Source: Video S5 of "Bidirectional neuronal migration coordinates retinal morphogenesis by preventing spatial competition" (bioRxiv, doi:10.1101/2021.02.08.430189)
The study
The authors film emerging photoreceptors in the retina of living zebrafish embryos, and ask how these neurons behave while the tissue is still growing and which parts of the cytoskeleton matter.

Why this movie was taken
It perturbs microtubules or myosin across the tissue, in four parts introduced by title cards. Tg(crx:gap-CFP) (gray) labels photoreceptors throughout. Part 1: heat shock at 36 hpf (hours post fertilization) switches on Stathmin1-mKate2 (blue), a microtubule-destabilizing protein. Part 2: colcemid, 100 µM, which depolymerizes microtubules. Part 3: Blebbistatin, 25 µM, a myosin inhibitor. Part 4: Rockout, 50 µM, a ROCK inhibitor. Drugs were added at 42 hpf; parts 2-4 include a DMSO control. In part 4 the control is left and Rockout right; the layout of the other parts is not confirmed. Spinning disk confocal stacks of 60 µm, every 15 min for up to 16 h, at 32 °C. Clock in hours:minutes. Scale bar 20 µm in part 4.

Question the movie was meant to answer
Does disturbing microtubules or myosin change where photoreceptors are, how they move or how they become arranged over time, and does each treatment act alike?

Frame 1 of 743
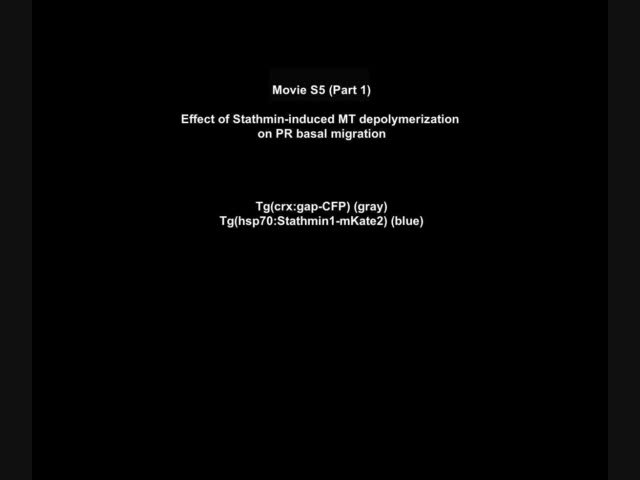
The system is the zebrafish retina while it is still growing: a pseudostratified neuroepithelium in which progenitors span from the apical surface, next to the pigment epithelium, to the basal surface, next to the lens. Progenitor nuclei travel to the apical surface to divide, so emerging photoreceptors share a crowded space with dividing cells, although their final place is a single layer along that same surface. The title card names basal migration, meaning that photoreceptor cell bodies move away from the apical surface. In other work on this retina, they later return while staying attached apically; the detour probably leaves room for progenitor divisions.

Microtubules could move or hold the cell body through the apical process, whereas actomyosin contraction could push or pull it. Part 1 tests the first: heat shock drives Stathmin1-mKate2 from the hsp70 promoter, and stathmin binds tubulin dimers and promotes microtubule disassembly. The crx-driven, membrane-targeted CFP outlines photoreceptors and their precursors. Because stathmin can act across the tissue, progenitors may be affected too, including their spindles, so a change in photoreceptor position need not arise within the photoreceptors alone.

No tissue is visible yet, only the card, so the photoreceptors' starting positions and stathmin expression remain unknown.

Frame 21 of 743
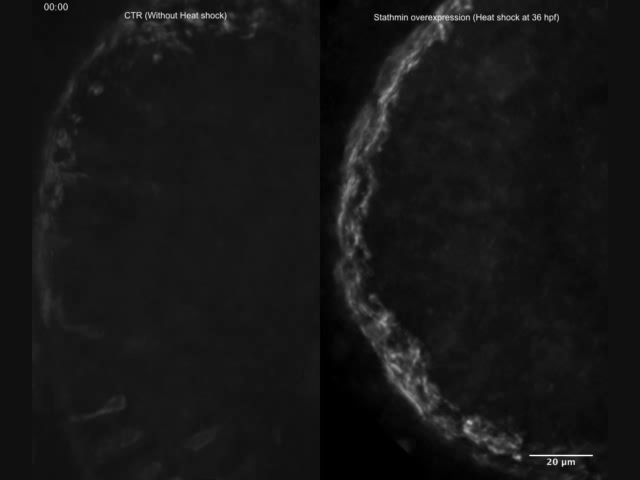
At the start of part 1, the control retina has only begun to produce photoreceptors. A few crx-positive cells lie along the apical rim, and toward the lower margin one has its cell body roughly 15 µm inside the tissue, with a thin process tapering back toward the apical surface. That shape fits a cell body displaced basally while still attached apically. Some of the small rings along the rim may belong to the pigment epithelium instead.

In the heat-shocked retina, no cell can yet be recognised as a photoreceptor. CFP forms a continuous, tangled lattice up to about 10 µm thick, drawn out along the surface rather than perpendicular to it. This is probably the pigment epithelium just outside the neural retina: in the authors' recording of normal layer formation, a similar crx:gap-CFP lattice surrounds regions that have no labelled neurons yet, and it becomes less prominent as photoreceptors emerge. It therefore says nothing about crowded photoreceptors or blocked migration. The heat-shocked retina, or this region of it, is probably younger than the control. Stathmin1-mKate2 is not evident here, and the control received no heat shock, so heat itself is uncontrolled.

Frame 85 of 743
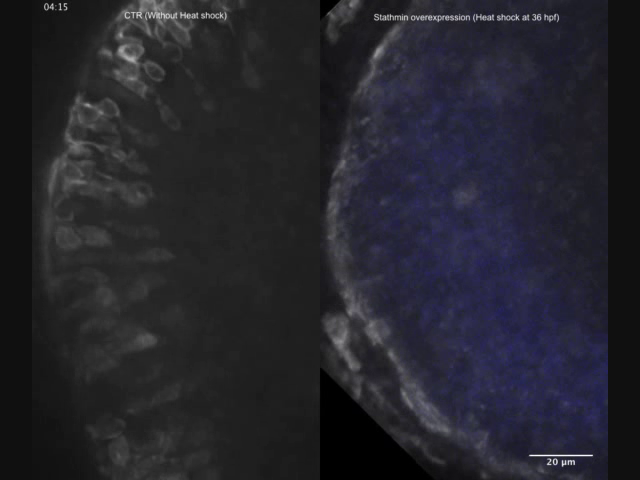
In the control, photoreceptors are now being produced and spreading into the tissue. By 00:30–01:00 some crx-positive bodies already lie roughly 30 µm from the apical surface, and by 04:15 the few cells have become many, at staggered depths. Most are stretched along the apicobasal axis, several with processes pointing back to that surface, as expected if bodies move basally while still attached.

In the heat-shocked retina, Stathmin1-mKate2 becomes detectable from about 01:15 and then rises through the tissue, progenitors probably included. The CFP lattice thins to a narrow line by 00:45–01:00. Pigment epithelial cells flatten as they spread over the retina in other work (PMC8530511), but a shift in focal plane could also thin it. No photoreceptors can be identified inside it yet, so the empty interior reflects a young or delayed retina and is not evidence that migration is blocked. One rounded cell sits just inside the rim from 00:30 to 04:15 without elongating or leaving. It could be stalled or arrested in mitosis, but it was already round before Stathmin was detectable, so microtubule loss need not be the cause, although mKate2 fluorescence can lag behind the protein. A faint round profile deeper inside is unexplained.

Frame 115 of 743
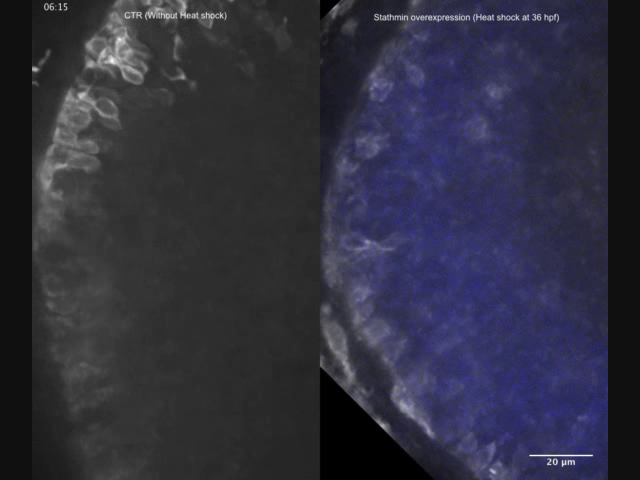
In the Stathmin-expressing retina, photoreceptor identity is now emerging without a clear move inward. Between about 05:15 and 06:15, as Stathmin1-mKate2 keeps rising, individual CFP-outlined cells resolve along the apical side, most with rounded or irregular bodies within about 15 µm of the surface. The rounded apical cell is still there, far longer than a normal mitosis would last, which favours arrest or a stalled cell body. One cell that sharpens from 05:45 has a pinched, apicobasally stretched outline, so elongation is not abolished. Faint round profiles some 35–40 µm deep might be mislocalised dividing cells or crx-positive bipolar precursors.

Because crx cells appear only now, the earlier empty interior partly reflected few emerged photoreceptors, not just blocked migration.

In the control, most remaining sharp bodies lie within about 15–20 µm of the surface. This could be the start of apical return, but the lower retina blurs at the same time, so focal drift may hide deeper cells.

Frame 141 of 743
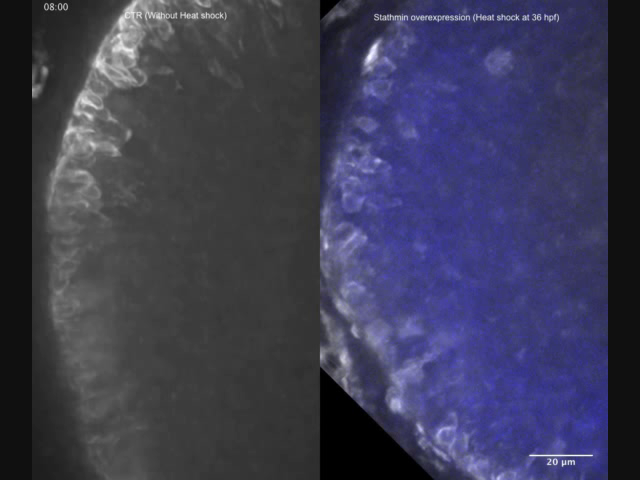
Control photoreceptors are assembling into an ordered layer. Between 06:15 and 08:00, CFP-outlined cells fill in along the apical surface, and most are elongated perpendicular to it, with bodies within about 20 µm. This fits apical return, although newly emerging cells could fill the band too.

With Stathmin, photoreceptors also accumulate apically, but as gappy clusters of rounded or angular cells, probably because weakened microtubules support a poorer apicobasal axis. Depth alone now hardly separates the two retinas; shape and order do. The pinched cell bulges inward at 06:30, and by 06:45 a rounded body sits nearer the surface in the same place, so it may have moved back, or the plane shifted. Lower down, a cell stretches a slanted process about 20 µm inward by 07:45 while its main body stays apical: protrusion without evident body movement, perhaps driven by actin.

The long-lived rounded apical cell persists. Deeper in the tissue, round CFP-positive cells about 8–10 µm wide keep appearing: one about 25 µm deep at 06:30–06:45, others in new places by 07:15, and one nearly 40 µm deep at 08:00. Each is sharp for only one or a few time points. They could be dividing cells displaced from the apical surface or crx-positive bipolar precursors, but their turnover argues against one arrested mitosis.

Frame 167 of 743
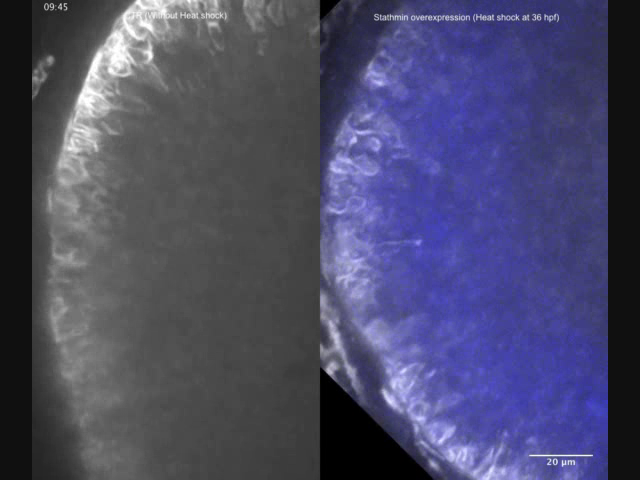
Photoreceptors keep accumulating along the apical surface in both retinas. In the control, they pack into a denser band with brighter CFP. Many taper basally to 20–25 µm, so polarity is clear even though the layer is not yet even.

With Stathmin, the gaps between clusters largely fill by 09:45. More cells now stand perpendicular to the surface, so the poor order I stressed at 08:00 partly reflected sparse, young cells. Others remain round or irregular. Midway along the rim, an elongated cell reaches inward from 08:30, and by 09:45 a thin process with a swollen tip ends about 30 µm deep, with no cell body at that depth. If it is the same cell, its body stayed or returned apically while the process persisted. Actin, or microtubules that escaped Stathmin, could support such a process.

The deep round cell is gone from its place by 08:15, and another appears around 08:45–09:00, then fades. Division, movement or focus could explain this, so prolonged arrest there is now poorly supported.

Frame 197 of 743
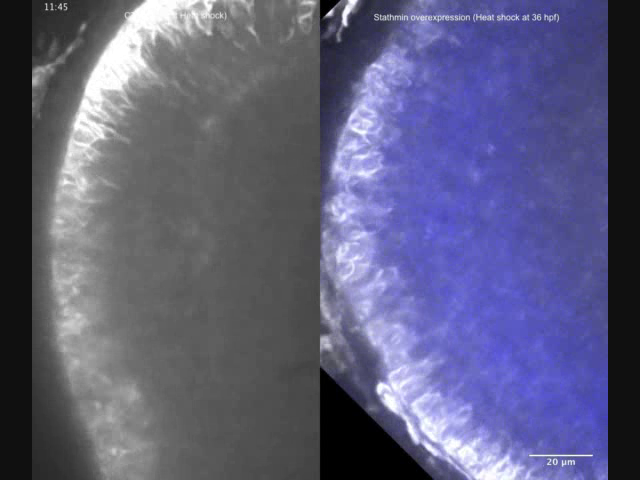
Both retinas are now consolidating a photoreceptor layer, and the Stathmin-expressing one is catching up in density and order. In the control, CFP brightens and slender cells tapering basally crowd the apical surface. With Stathmin1-mKate2 still present, the clusters join into a nearly continuous band about 15–20 µm deep by 11:45, with many cells perpendicular to the surface but some still rounded. Apical placement therefore does not require fully normal microtubules, though these cells may never have migrated far inward.

The inward process supports this: its tip, about 30 µm deep at 09:45, becomes the point of a tapered cell at 10:00, withdraws roughly 10 µm by 10:15, and is indistinct afterward. The cell probably retracted it, perhaps by actomyosin contraction, although a focal shift could contribute.

A faint deeper CFP arc appears in the control, possibly crx-positive bipolar precursors. With Stathmin, a deep round profile seen at 10:00 is gone by 10:15, and at 10:45 two bright, unequal round bodies lie side by side about 35 µm from the apical surface, gone by 11:00. The pair could be daughters of a displaced division or fragments of a dying cell; one time point cannot decide. Neither event indicates stable arrest.

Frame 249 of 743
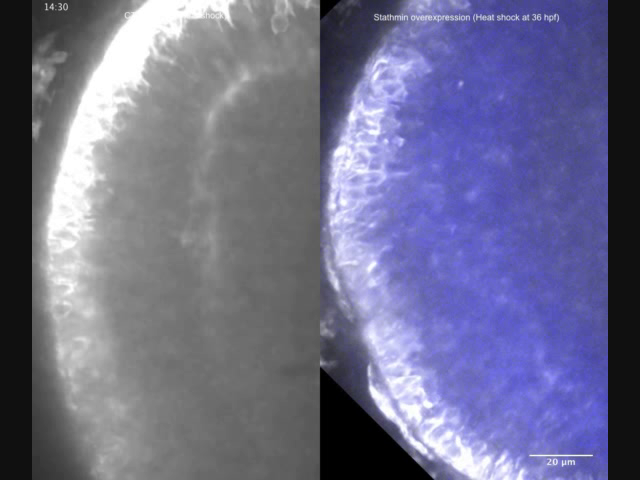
The control retina is now building its inner layers as well as its photoreceptor layer. Long basal tapers, still evident at 12:15, give way to a compact apical band with short tips by 14:30, as expected if cells settle and shorten, though saturated CFP hides many outlines. Deeper, scattered CFP patches join between 12:15 and 14:00 into a thin arc about 50 µm from the surface. I earlier suggested bipolar precursors, but its narrowness now fits neurites better, probably crx-positive bipolar axons entering the forming inner plexiform layer.

The Stathmin-expressing retina shows only faint CFP patches roughly 40 µm deep and no comparable arc. A younger stage is the simplest reason, since its photoreceptors emerged hours later than the control's; impaired axon growth, heat shock or the bright mKate2 background could also contribute. Its photoreceptors remain apical, and CFP falls off with depth much as in the control, but rounded or polygonal bodies are stacked two or three deep in places, so I overstated its recovery of order. Two round profiles just inside the band at 13:30 are mostly gone afterward; their identity is unclear.

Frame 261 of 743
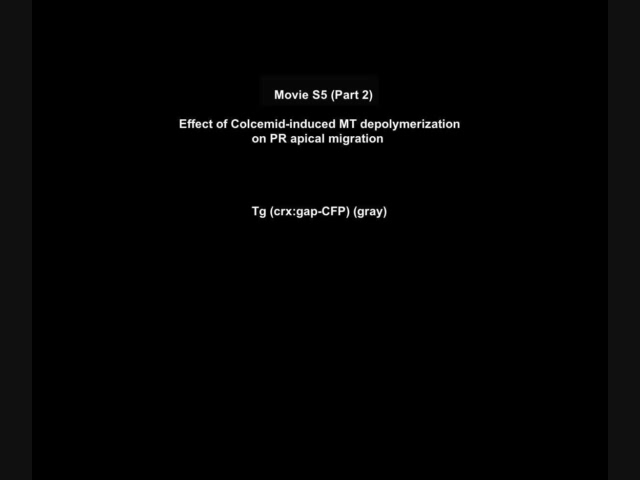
The experiment now turns to the return journey: how displaced photoreceptor cell bodies get back to the apical surface. The card names apical migration, and colcemid was added at 42 hpf, when some photoreceptors may already lie basally, whereas Stathmin was induced at 36 hpf and might have kept cells from ever moving inward. Part 1 therefore says little about whether return needs microtubules.

Colcemid binds tubulin and depolymerizes microtubules faster than a heat-shock transgene can act. If microtubules drive the return or hold cells basally, bodies should stay deep or come back early, respectively. If actomyosin pulls them back, return should continue. Colcemid also blocks spindles, so rounded, arrested progenitors could crowd the apical surface and obstruct arriving cells. No colcemid-treated tissue is visible yet.

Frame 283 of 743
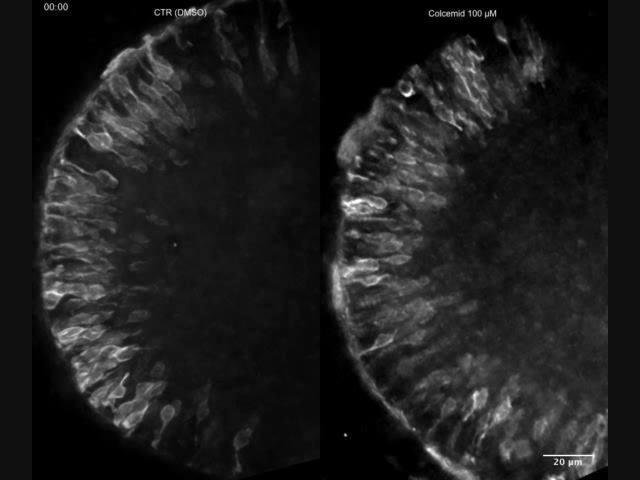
Part 2 begins with many photoreceptors already displaced basally, so here, unlike at the sparse start of part 1, the return journey can be tested. In the DMSO control, crx-positive cells pack along the apical surface with bodies spread through about 25–30 µm. Toward the lower margin, rounded bodies hang on thin processes reaching back to that surface, the shape expected of a displaced cell that stays apically attached.

The colcemid retina has many bodies about 25–40 µm deep, also elongated and several with apical processes, so attachment and apicobasal shape are still present. Their greater depth could reflect stage, section angle or an early drug effect, since the delay between drug addition and 00:00 is unknown. Dark gaps between these bodies and the apical surface probably hold unlabelled progenitors, perhaps rounded in arrested mitosis. One bright, ring-like cell at the surface could be mitotic or dying. Whether bodies return must be judged against these unequal starting depths.

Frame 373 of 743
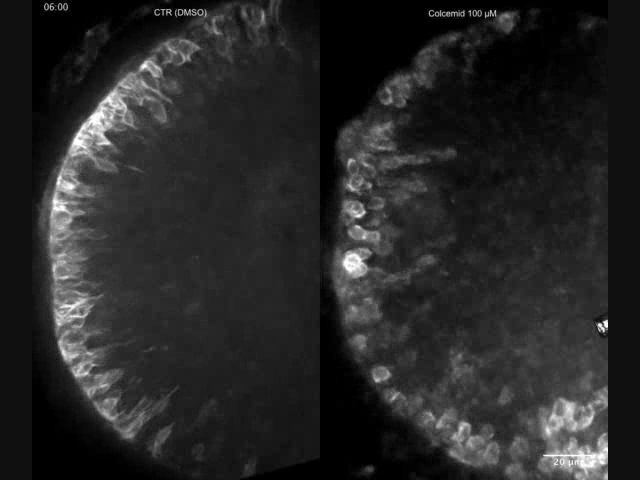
Photoreceptor bodies are returning to the apical surface in both retinas, so this journey evidently does not need intact microtubules, if colcemid is working as expected. In the control the return comes late: bodies still fill about 25 µm at 03:00, then form a brighter, compact apical band about 15 µm deep by 06:00, with slender basal tapers.

In colcemid, labelled cells begin to leave the deep zone between 01:00 and 02:00, and rounded bodies appear along the surface. By 04:00 most deep, elongated cells have gone from the lower retina, while more round ones line the rim. The move therefore seems to start earlier than in the control but does not finish earlier, since the labelled band is still wider, about 20 µm, at 06:00. Stable microtubules may normally hold bodies basally; their loss can also activate Rho and myosin through GEF-H1 in other cells, perhaps speeding retraction. Arrested mitoses could add round cells: some persist from 02:00 to 06:00, and a focal shift could contribute.

Strands still reach about 40–45 µm inward. A bright cluster of round cells near the lower margin stays put; it may be the ventral patch, where zebrafish photoreceptors differentiate first, with its cells rounded by the drug. The obstruction by arrested progenitors I raised did not prevent return.

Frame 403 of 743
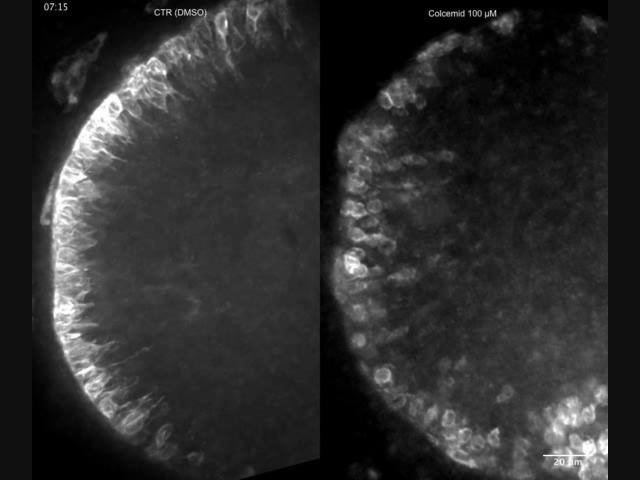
Control photoreceptors finish settling into a dense, polarised layer. One deep cell, its body tapering to a tip about 30 µm inward from 06:00 to 06:30, is no longer distinct there by 07:00 as neighbours with shorter tips fill the band. That fits retraction, though focus may contribute. A faint curved CFP signal appears roughly 50 µm deep, resembling part 1's arc and probably marking early bipolar neurites.

Colcemid-treated photoreceptors stay apical but do not build that layer: round or angular bodies sit in loose clusters, so reaching the surface and becoming columnar are separable, and the second seems more microtubule-dependent. The inward strand stays about 45 µm long and is lumpy along its length, with swellings about 5 µm wide, some ring-like. Small cells in a row, or fragments of a degenerating cell, fit these better than a single beaded process, so the strand may include bodies that never returned. The bright cluster near the lower margin also stays in place. Part 2 stops at 07:15, so delayed recovery is untested.

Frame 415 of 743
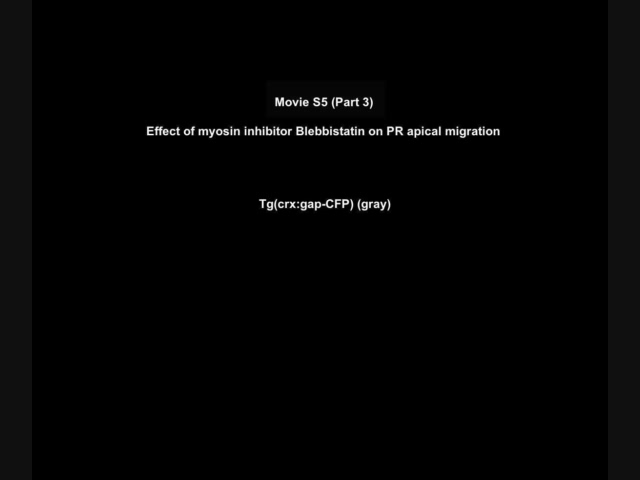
The experiment now asks whether myosin contraction brings displaced photoreceptors back to the apical surface, the motor candidate left by part 2, where return continued under colcemid. Blebbistatin holds myosin II in a state that binds actin weakly, so force falls while microtubules stay intact. If actomyosin pulls or pushes bodies apically, they should remain deep while the control band compacts. If they return anyway, another force, such as crowding by neighbours, must suffice, or inhibition was incomplete: blue light inactivates blebbistatin, and CFP excitation may do so here.

The drug reaches every cell. Progenitors may fail cytokinesis, and in other work their own apical nuclear movement in this retina depends on actomyosin (PMC2791877), so a block need not arise within photoreceptors. No blebbistatin-treated tissue is visible yet.

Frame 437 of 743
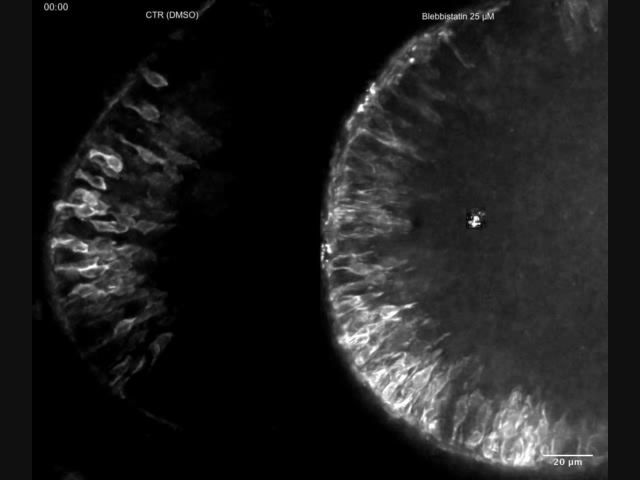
Part 3 begins with photoreceptors in mid-detour in both retinas, so their return can be tested. In the DMSO control, crx-positive bodies sit at staggered depths, from near the apical surface to roughly 30 µm inward. Several hang on thin apical processes, with fainter profiles reaching about 45 µm.

Blebbistatin-treated cells are also slender, aligned apicobasally and, where single cells can be traced, linked to the apical surface. Myosin inhibition has therefore not yet visibly abolished attachment or elongation, although these features may predate the drug. Bodies fill most of a band about 30–35 µm deep, densest toward the lower margin. The greater number of labelled cells could reflect stage or section plane.

The diffuse interior glow is weak evidence for crx expression, since blebbistatin itself fluoresces and display settings may differ. The control's deepest cells start at least as deep as the treated ones, so failed return should show as a treated band that stays thick while the control compacts.

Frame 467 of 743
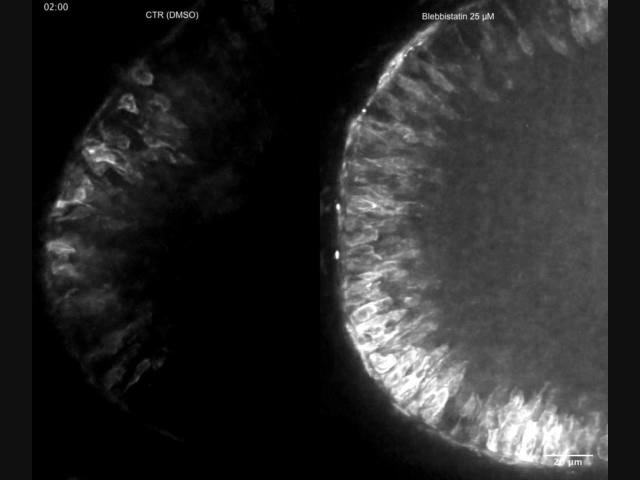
Blebbistatin-treated photoreceptors keep their staggered depths over these two hours. Their band still measures about 30–35 µm, and most cells remain elongated along the apicobasal axis, so lowering myosin activity has not quickly collapsed their polarity or attachment. CFP increases and more club-shaped bodies resolve in the upper retina, probably as crx expression matures, although the eye also shifts.

Toward the lower margin, slender profiles are joined by broader cells. Two large, oval cells, roughly 8 µm wide, stay distinct there from 01:00 through 02:00. An hour in one shape without dividing makes an ordinary mitosis unlikely. They could be precursors delayed in division, as lost myosin would block cytokinesis, or swollen photoreceptors.

The unchanged depth does not yet show a blocked return. The control has not formed a compact layer either: some cells lie apically, but others remain roughly 25–30 µm deep, and its loss of sharp cells from 01:00 probably reflects focal drift.

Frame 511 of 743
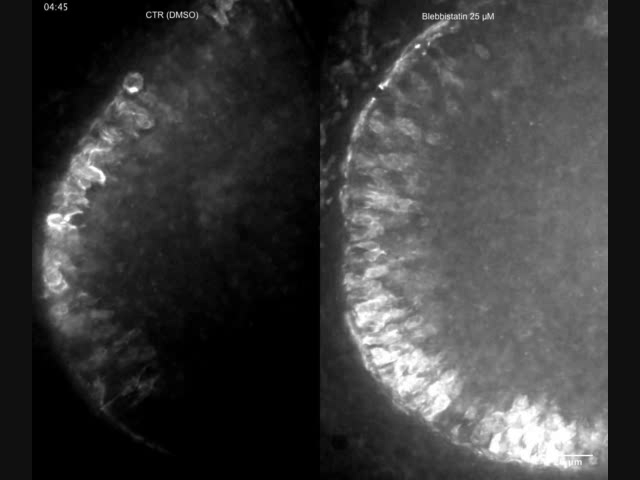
Control photoreceptors are now returning to the apical surface, while blebbistatin-treated ones largely are not. In the upper and middle control retina, elongated cells still reach about 25–30 µm inward at 02:45. Most of these deep profiles are gone by 04:00, and by 04:45 the CFP-outlined bodies form a compact band about 15 µm deep. Return is regional: toward the lower margin, slender cells still extend about 30 µm inward, perhaps because that area is younger.

The blebbistatin band remains about 30–35 µm thick, with many cells stretched along the apicobasal axis. Myosin force therefore probably helps bring bodies back, whereas attachment and elongation tolerate its loss. Crowding alone looks less sufficient, since this dense band has not compacted. Some treated cells look broader, especially low in the retina, where CFP is saturated.

Slowed development or blocked progenitor divisions could also delay return, and rising background haze hides individual paths. The tissue-wide drug cannot show whether the required contraction lies within photoreceptors.

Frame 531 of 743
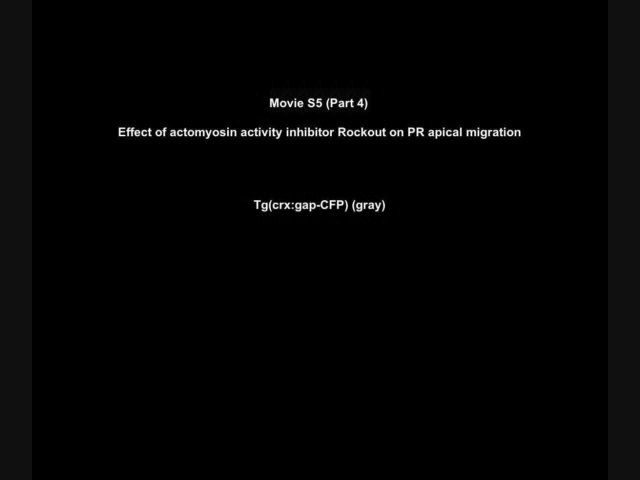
The experiment now asks whether ROCK supplies the signal for the contraction that seems to bring photoreceptor bodies back apically. Blebbistatin acts on the myosin motor. Rockout acts upstream: ROCK raises myosin light chain phosphorylation, partly by inhibiting myosin phosphatase, and stabilises actin filaments through LIM kinase and cofilin. If treated bodies also stay deep while the control compacts, two drugs with different targets would agree, making a blebbistatin side effect less likely. If they return, another kinase such as MLCK may activate myosin, or inhibition was partial.

ROCK is also active in progenitors, but in other work their apical nuclear movement in the retina relies more on formin-driven actin than on ROCK, so a block here would be harder to blame on that movement.

Part 3 ended at 04:45 with the blebbistatin band still thick, so it shows failed or delayed return, not permanent arrest. No Rockout-treated tissue is visible yet.

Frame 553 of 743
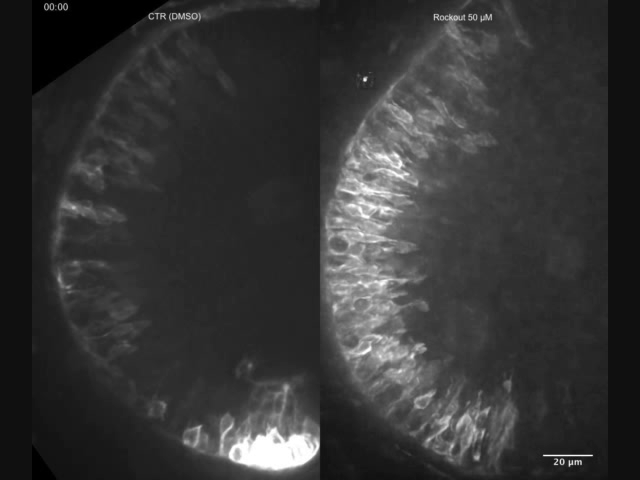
Part 4 starts with most photoreceptors in mid-detour in both retinas, so their return can be tested. In the DMSO control, slender crx-positive cells lie sparsely along most of the rim and reach about 25-30 µm inward. At the lower margin, a patch is already further on, with bright bodies packed against the apical surface and fine strands extending about 30 µm inward. This is probably the ventral patch, where zebrafish photoreceptors are known to differentiate first. If lower margins are generally older, my guess in part 3 that late return there reflected younger tissue is weakened.

Rockout-treated cells form a denser band about 35-40 µm deep, still apicobasally stretched; one ends in a swollen tip on a thin neck. Elongation is therefore present, though it may predate the drug. A round profile about 8 µm wide at the apical surface could be a dividing progenitor outlined by labelled neighbours. The treated band starts deeper and more crowded, so its change over time matters more than its absolute depth.

